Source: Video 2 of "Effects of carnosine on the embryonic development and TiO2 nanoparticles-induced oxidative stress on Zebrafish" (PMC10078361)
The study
The authors keep zebrafish (Danio rerio) embryos in 24-well plates at 26 °C, one per well, expose them to the dipeptide carnosine (0.1 to 20 mM) or to titanium dioxide nanoparticles, and check development, heartbeat, body length and malformations up to 96 hours post fertilization (hpf).

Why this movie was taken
It is the untreated control at 72 hpf, in a set that films control and carnosine-exposed animals at 48 and 72 hpf. One whole larva is seen in colour through a binocular microscope with a camera. No fluorescent marker or stain is described for these videos; the paper does not explain the red area visible in the frames. Single panel; no clock or scale bar. The frame interval is not stated, and many frames of the file are repeats. "clideo.com" is a watermark from video-editing software.

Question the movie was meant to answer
What do the body shape, heartbeat and any movement of an untreated larva look like at 72 hpf, as a reference for the exposed animals?

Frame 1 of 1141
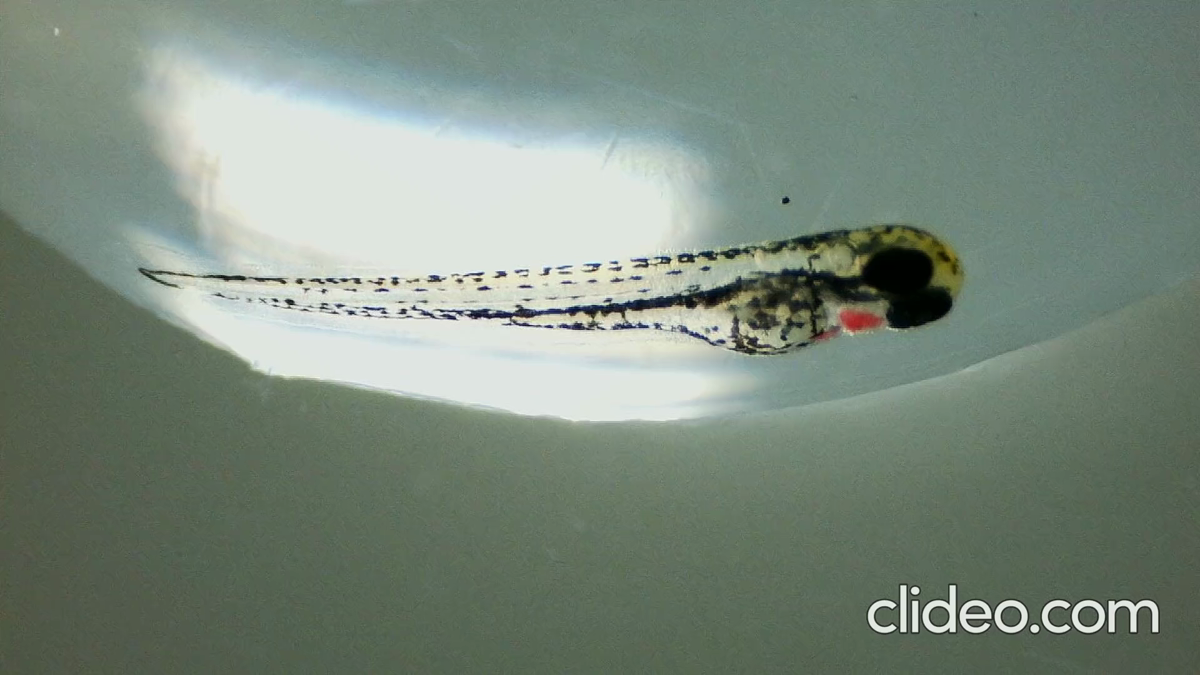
This is a hatched zebrafish larva living on maternal yolk while its heart, blood and trunk muscle should already work. At this stage, a two-chambered heart normally draws venous blood across the yolk into the atrium, and the ventricle ejects it toward the gill arches and aorta. Spinal circuits drive the segmented muscle in brief bouts of swimming. As the untreated reference for carnosine exposure, this animal shows what form, heartbeat and movement to expect without the dipeptide.

The larva is free of its chorion, with a straight axis and no obvious curvature or large pericardial swelling. Melanophores have settled into dorsal, lateral and ventral stripes and over the yolk, the retinal pigment epithelium makes both eyes opaque, and the tint over the head probably comes from xanthophores. A rounded yolk with a tapering extension remains, so reserves are not exhausted; no inflated swim bladder is evident.

The strongly coloured patch between yolk and eye lies where the heart should be. A thin, paler streak runs toward it along the front of the yolk, the venous inflow route, and a narrow pale gap separates the two. Haemoglobin in blood filling the heart is the likeliest source, although pooled blood or an undescribed reporter remains possible. One frame cannot show beating or swimming.

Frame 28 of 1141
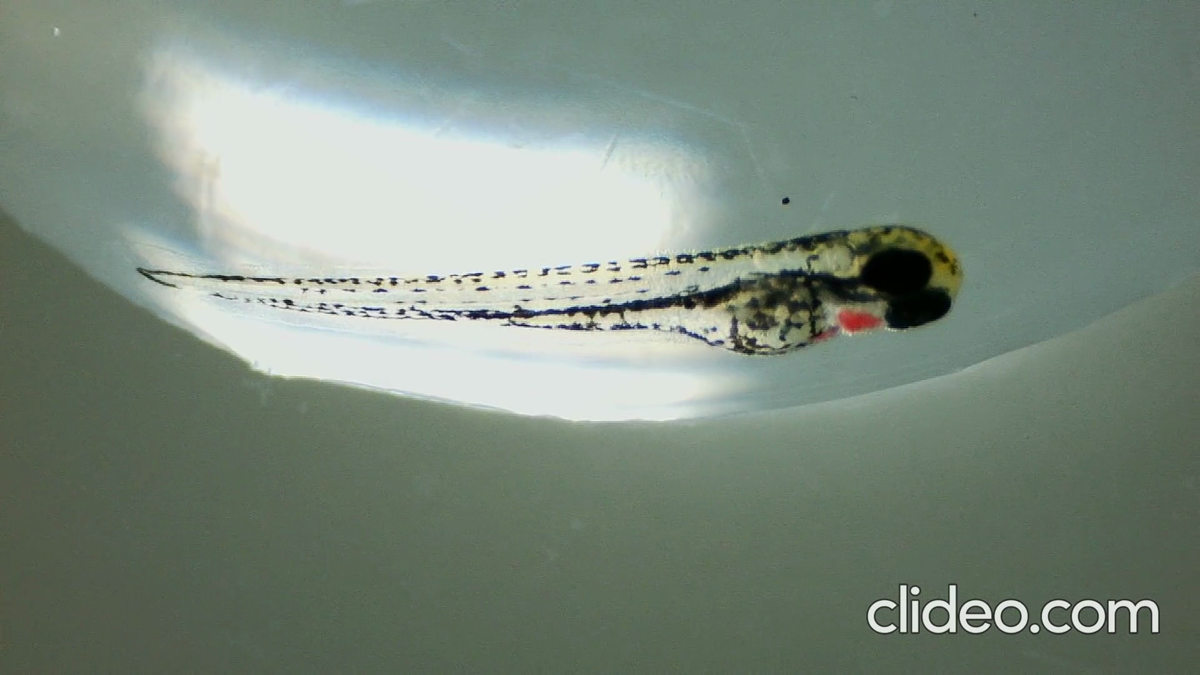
The heart region beats while the rest of the larva is still. The narrow pale tissue between the front of the yolk and the blood-coloured patch jerks briefly about once every eight file frames, three more times after the opening view, and settles back more slowly each time. A beat this regular and this local points to a heart chamber; the place, beside the yolk and just above the inflow streak, suits the atrium.

The blood-coloured patch does not visibly take part. Its outline and colour stay the same while the tissue behind it moves, so the colour may mark blood that is not being emptied with each beat. The frame interval is unknown, so this spacing cannot be turned into beats per minute.

The trunk stays straight, the pigment stripes along the muscle keep their spacing, and neither tail nor head makes a stroke. Such rest is normal between the short, intermittent swimming bouts of young larvae and does not suggest paralysis.

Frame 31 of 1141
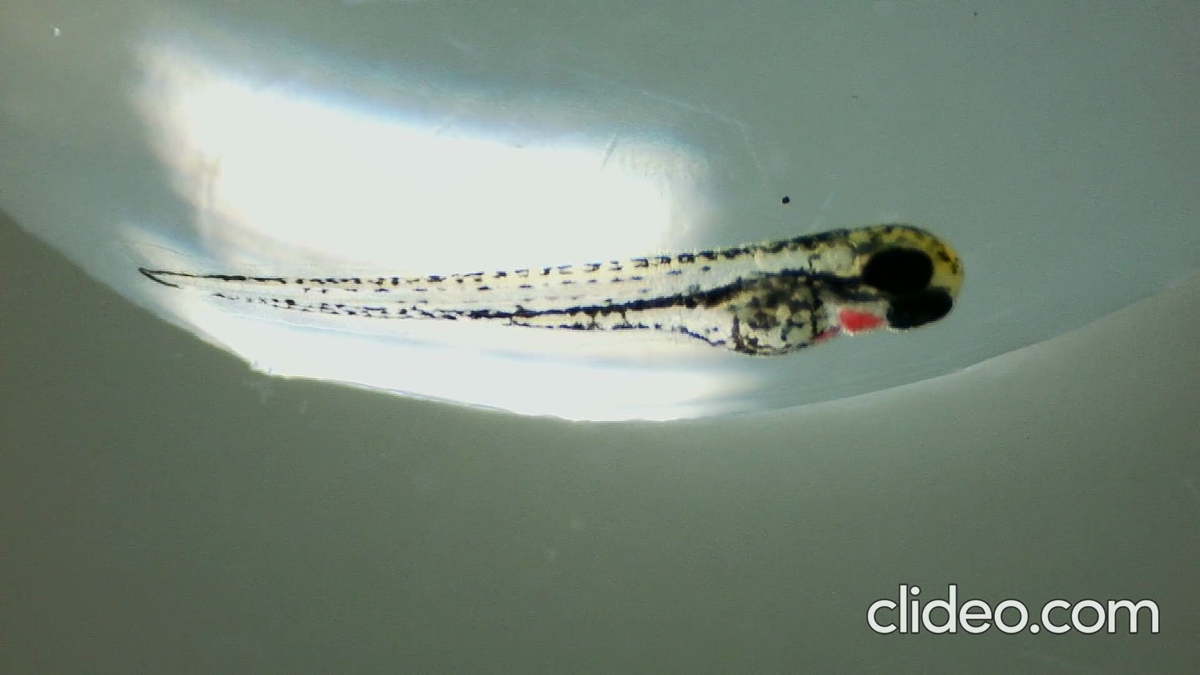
The larva is still between swimming bouts, but it is being shaken slightly. Eye, heart region and trunk step back and then headward again together, by about a tenth of one percent of body length, while the speck in the water barely moves, and the image softens as this happens. The trunk does not bend, and the melanophore stripes keep their spacing.

A swimming stroke would need muscle on one side to shorten, sending a bend toward the tail. A rigid to-and-fro this small, with blur, more likely reflects a disturbance of the dish or water. Small pectoral-fin strokes could also nudge the body, but the fins cannot be resolved.

The step covers less than half of a heart cycle and falls in its quiet part, between two beats of the tissue behind the patch. The blood-coloured patch moves with the head and keeps its shape.

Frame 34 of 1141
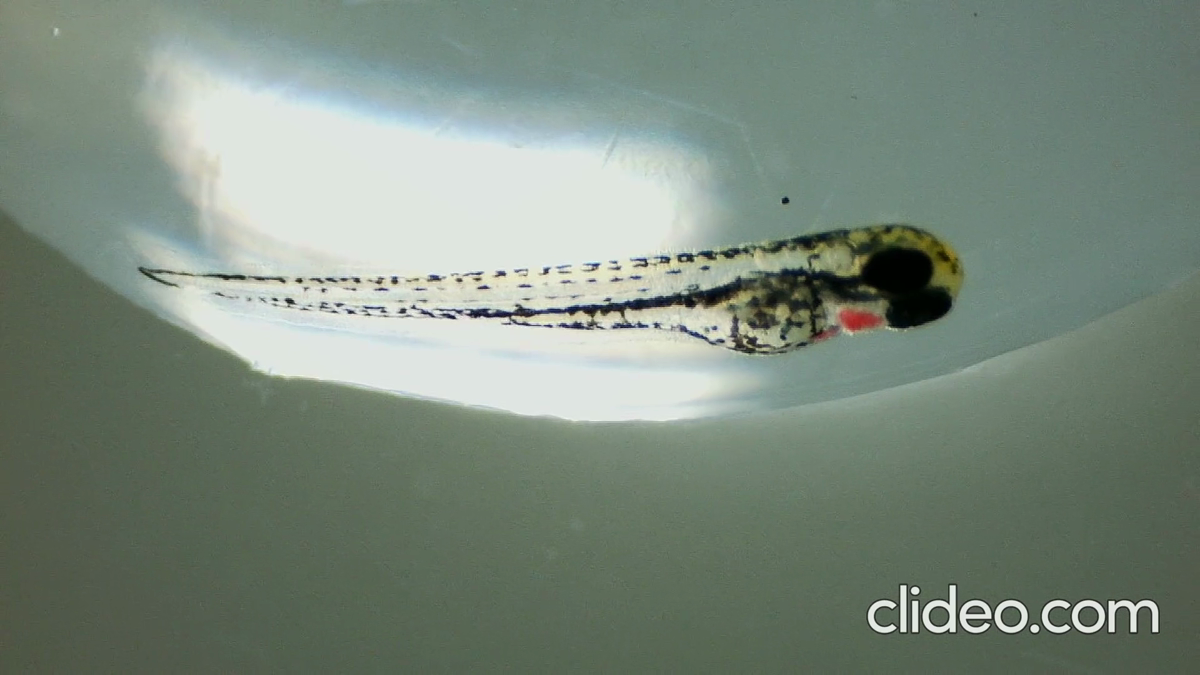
The heart makes another beat: the pale tissue between yolk and blood-coloured patch jerks on schedule, about eight frames after the last one. The patch itself, and the inflow streak below the moving tissue, keep their outlines.

The larva makes no swimming stroke, but the shaking continues. Tail, trunk, yolk and head all shift toward the back by about a tenth of one percent of body length and return almost at once, in a still softened image. Because the parts move together and no bend travels down the body, a disturbance of the dish or water explains this better than muscle. The slight headward step seen before reverses, which also argues against swimming.

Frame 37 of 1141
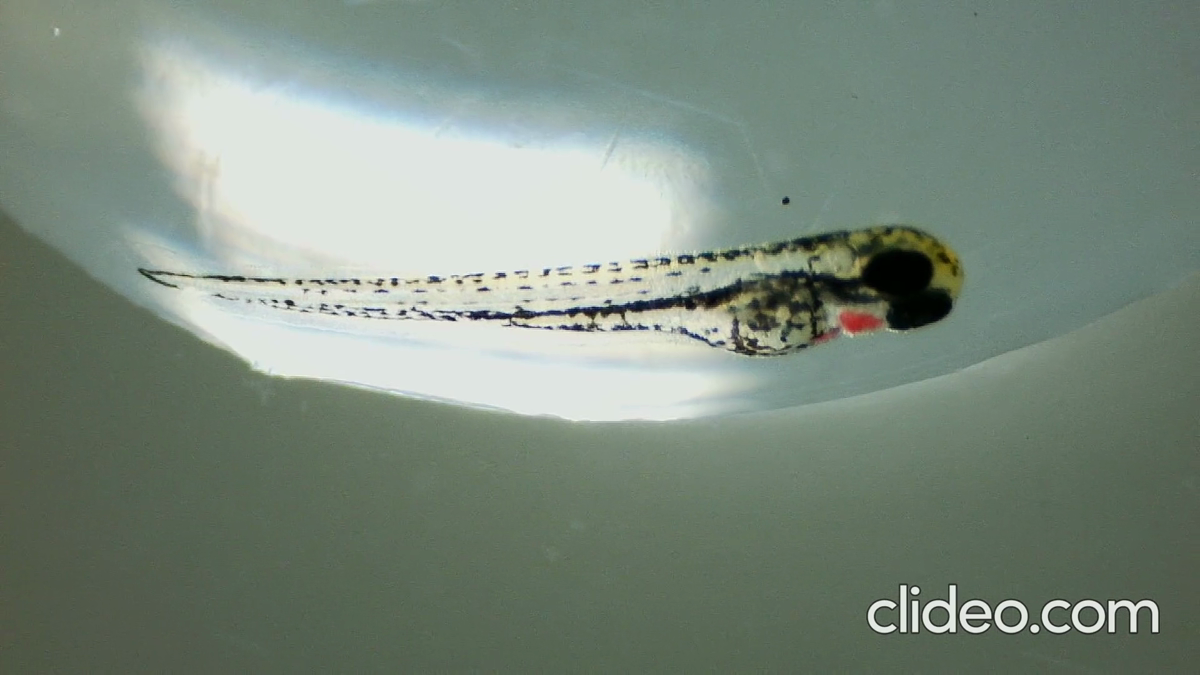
The heart is in the quiet part of its cycle: the tissue behind the blood-coloured patch settles back after its latest beat, and no new one occurs in this short step. The patch keeps its size, shape and place relative to eye and yolk, and the inflow streak is unchanged along the front of the yolk.

The larva makes no swimming stroke. Its whole body, tail included, moves a hair toward the belly side, about a tenth of one percent of body length, continuing the rigid to-and-fro of the last few views. No bend passes along the trunk and the melanophore rows keep their spacing, so this is passive shaking and not a muscle or fin stroke.

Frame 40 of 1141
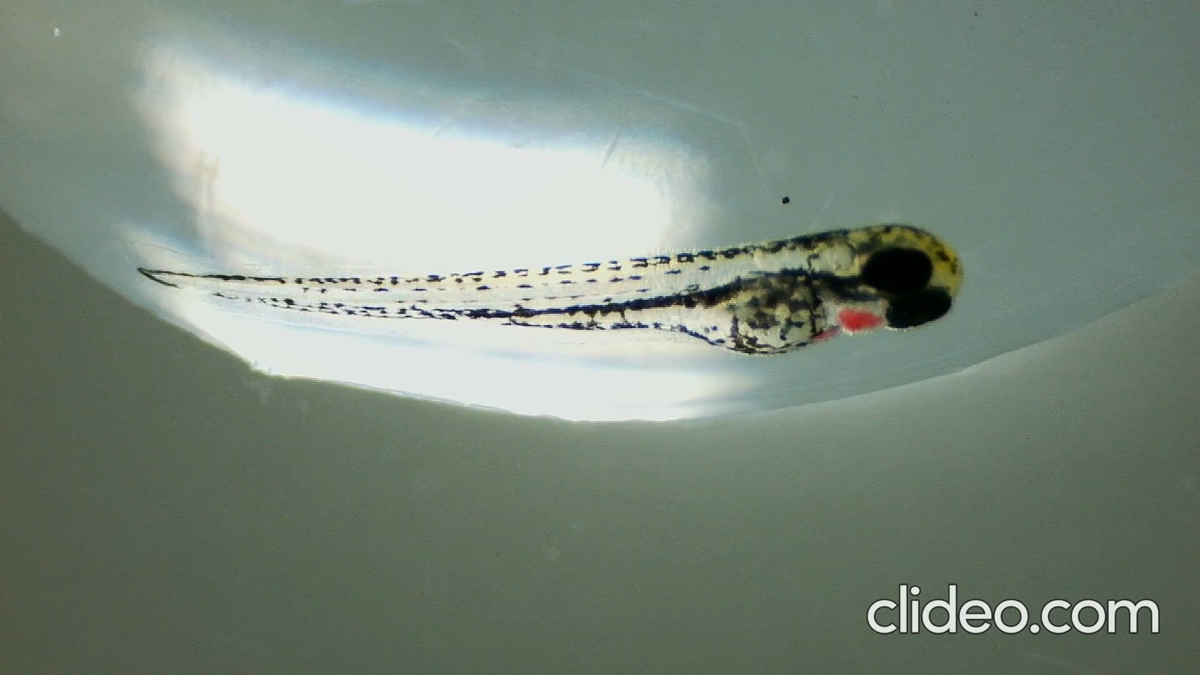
The larva remains at rest while its body swings back: tail, trunk, yolk and head all sit about a tenth of one percent of body length further toward the back, undoing the belly-side step just before. A rigid step that comes and goes without a trunk bend is better read as passive shaking in the water than as a muscle stroke or a change in posture.

The heart is at the relaxed end of its cycle, with the tissue between yolk and patch close to its resting position and no beat completed in this interval. The blood-coloured patch travels with the eye and yolk, so its small displacement is not a contraction, and its outline stays constant.

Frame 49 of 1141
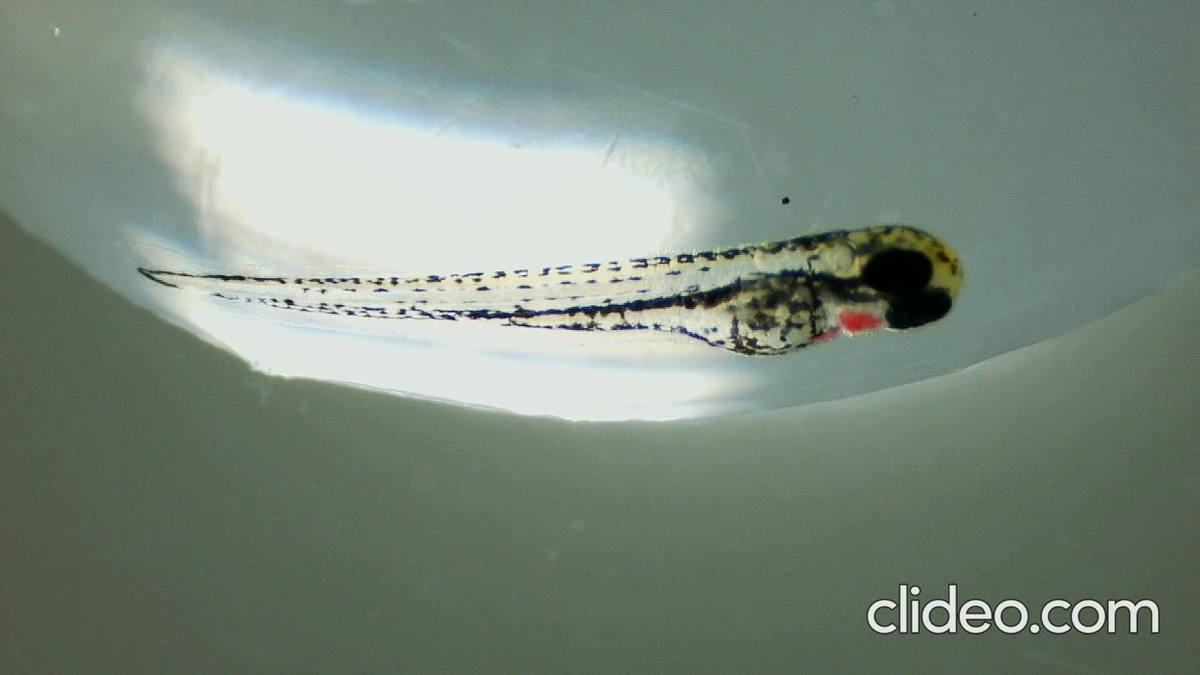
The heart completes one more full cycle: the tissue between yolk and blood-coloured patch jerks, relaxes, and is about to jerk again eight to nine frames later. The steady spacing through the shaking supports a heartbeat over a movement artefact. The patch again does not narrow or empty with the beat, and the inflow streak persists.

The larva makes no visible stroke. The body rests a hair further toward the belly side, within the range of the earlier shaking, and the image regains most of its sharpness as the disturbance fades. With no inflated swim bladder evident, the animal probably lies on or near the well bottom, where it could hold position with little muscular effort. The continued stillness says nothing about whether it would respond to touch.

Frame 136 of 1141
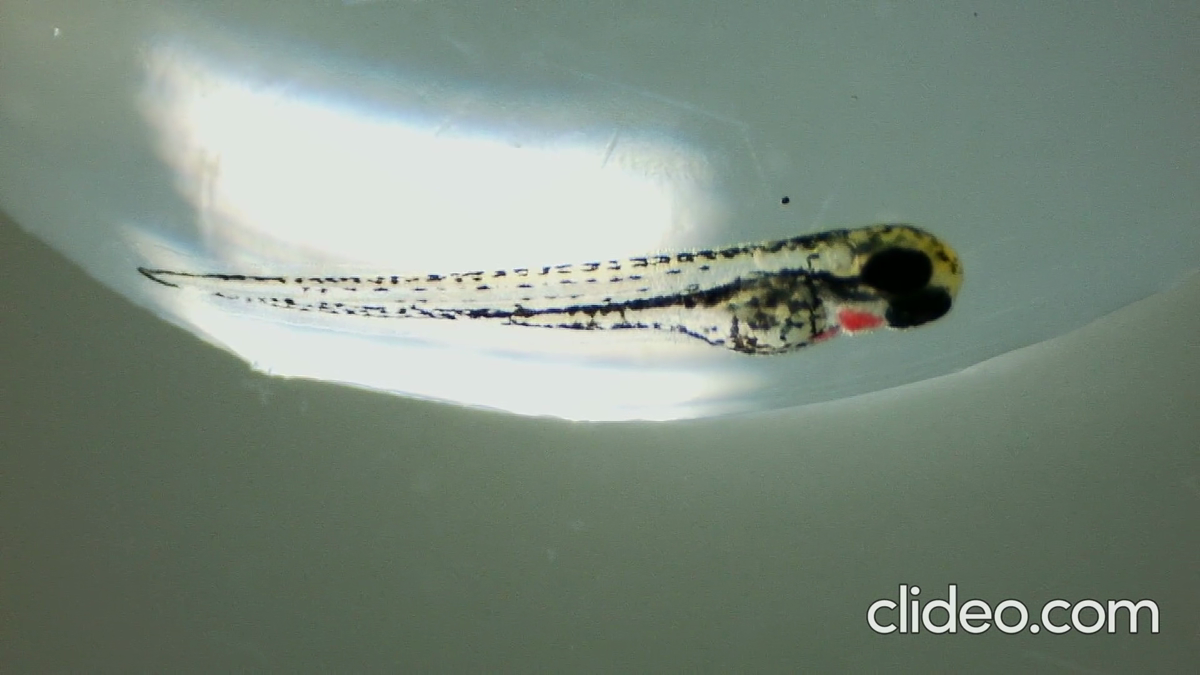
The heart beats about eleven times in this longer stretch, at an even spacing of roughly eight frames and with no missed or early beat. The motion stays confined to the pale tissue between yolk and blood-coloured patch, probably the atrium. The patch itself neither pulses with it nor drains or swells lastingly, so its blood, if that is what it is, is not being visibly exchanged beat by beat.

Zebrafish hearts at this age beat nearly three times a second at 27 °C (171 per minute in PMC13262856). This rhythm cannot be compared with that figure because the time between frames is not given.

The larva makes no swimming bout: no bend passes along the trunk, the two eyes keep the same overlap, and the rounded, clear ear vesicle behind the nearer eye keeps its place. The body has not rolled, which fits an animal supported by the well bottom. Slight shaking of the whole body returns twice, the second time just before this view.

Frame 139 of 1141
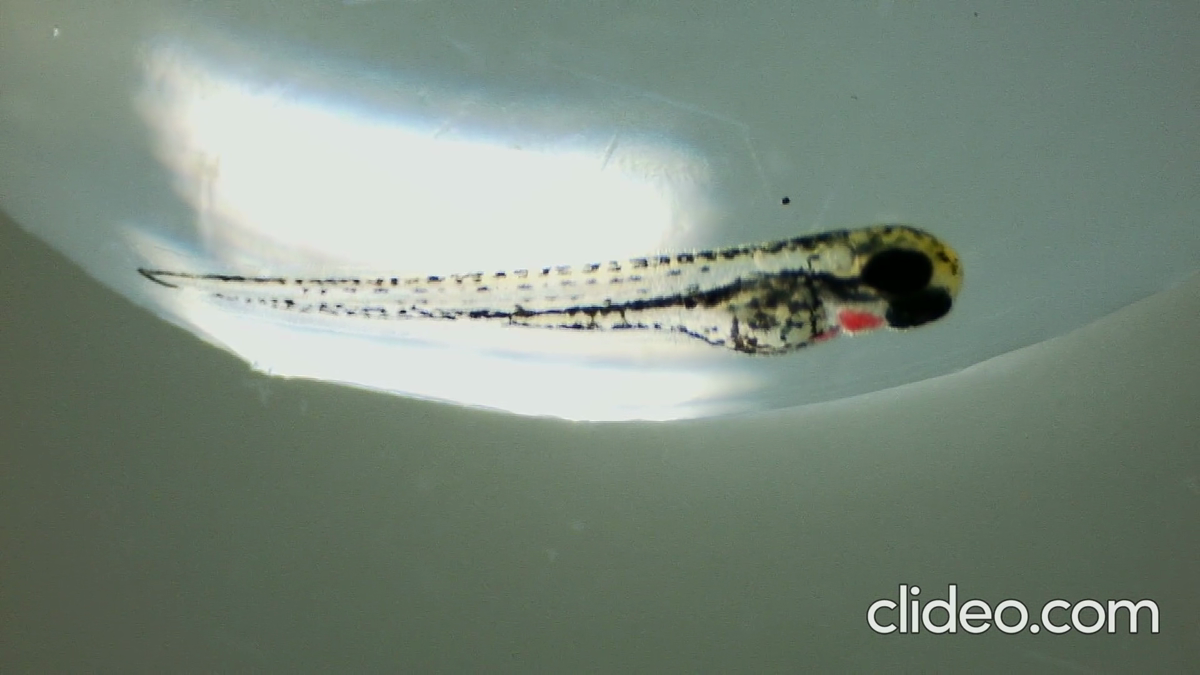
The larva stays at rest with no bend along the trunk, while the same slight shaking carries the body by about a tenth of one percent of its length. Some melanophores in the fine lateral row look paler and less crisp, but their spacing is unchanged. Pigment drawing together inside these cells normally takes many seconds to minutes and should leave compact dark spots, so a loss of image sharpness during the shaking explains the fading better than a pigment response.

The heart beats once on schedule, as the tissue between yolk and blood-coloured patch jerks and begins to settle. The patch stays filled and does not narrow, and the inflow streak still lies along the front of the yolk.

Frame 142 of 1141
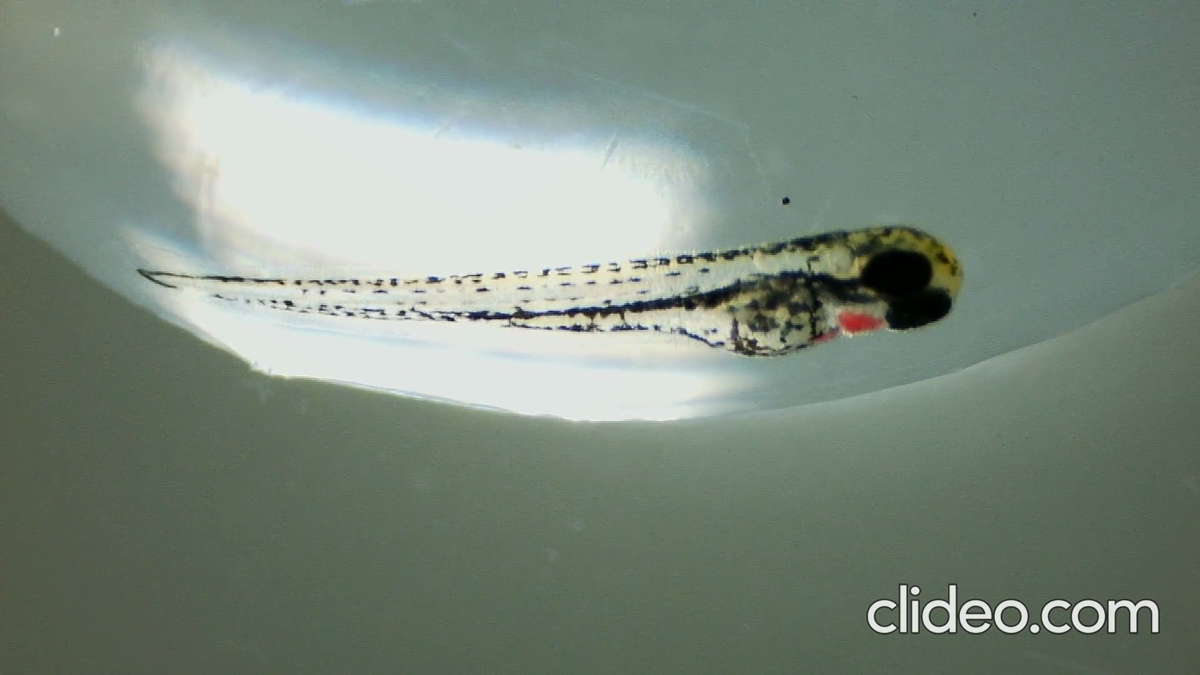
The larva stays at rest, with no bend along the trunk muscle and no tail stroke. The lateral melanophores regain much of their darkness and edge, with the same spacing and outlines. Pigment granules carried along microtubules inside these cells could hardly draw together and spread again over so few frames, and no compact-spot stage was seen, so image sharpness had changed and not the pigment.

The whole body, tail included, shifts toward the belly side by at most about two tenths of one percent of its length. Because head, yolk, trunk and tail go together, this is rigid shaking and not a bend.

The heart is in the quiet part of its cycle, with the tissue behind the blood-coloured patch settling after its last beat. The patch follows the head without changing shape.

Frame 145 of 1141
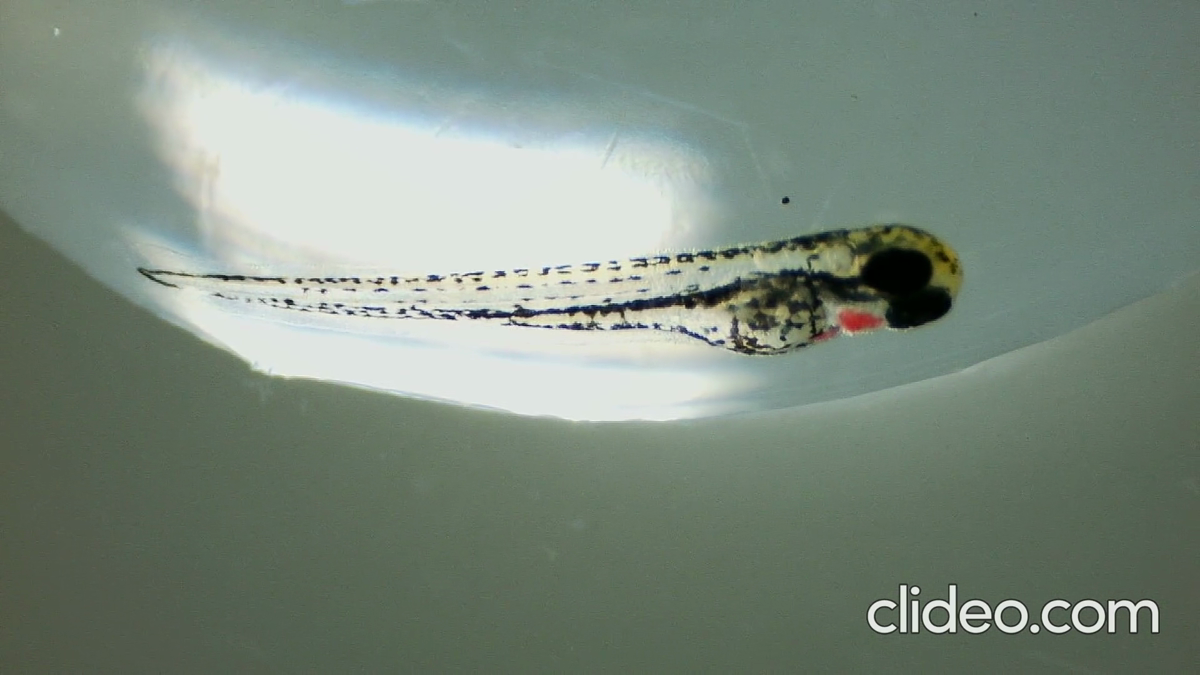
The heart starts its next beat at the end of this step: the tissue between yolk and blood-coloured patch jerks again, eight to nine frames after the previous time. The patch moves only as the head does and stays filled, and the inflow streak keeps its shape.

The larva did not otherwise change state. Tail, trunk, yolk and head return together toward the back, undoing the belly-side step just before, and the melanophores look crisper as the shaking fades. This rigid back-and-forth without a travelling bend again fits a disturbance of the dish or water better than muscle work. As a control reference, the interval documents rest with a steady heart rhythm.

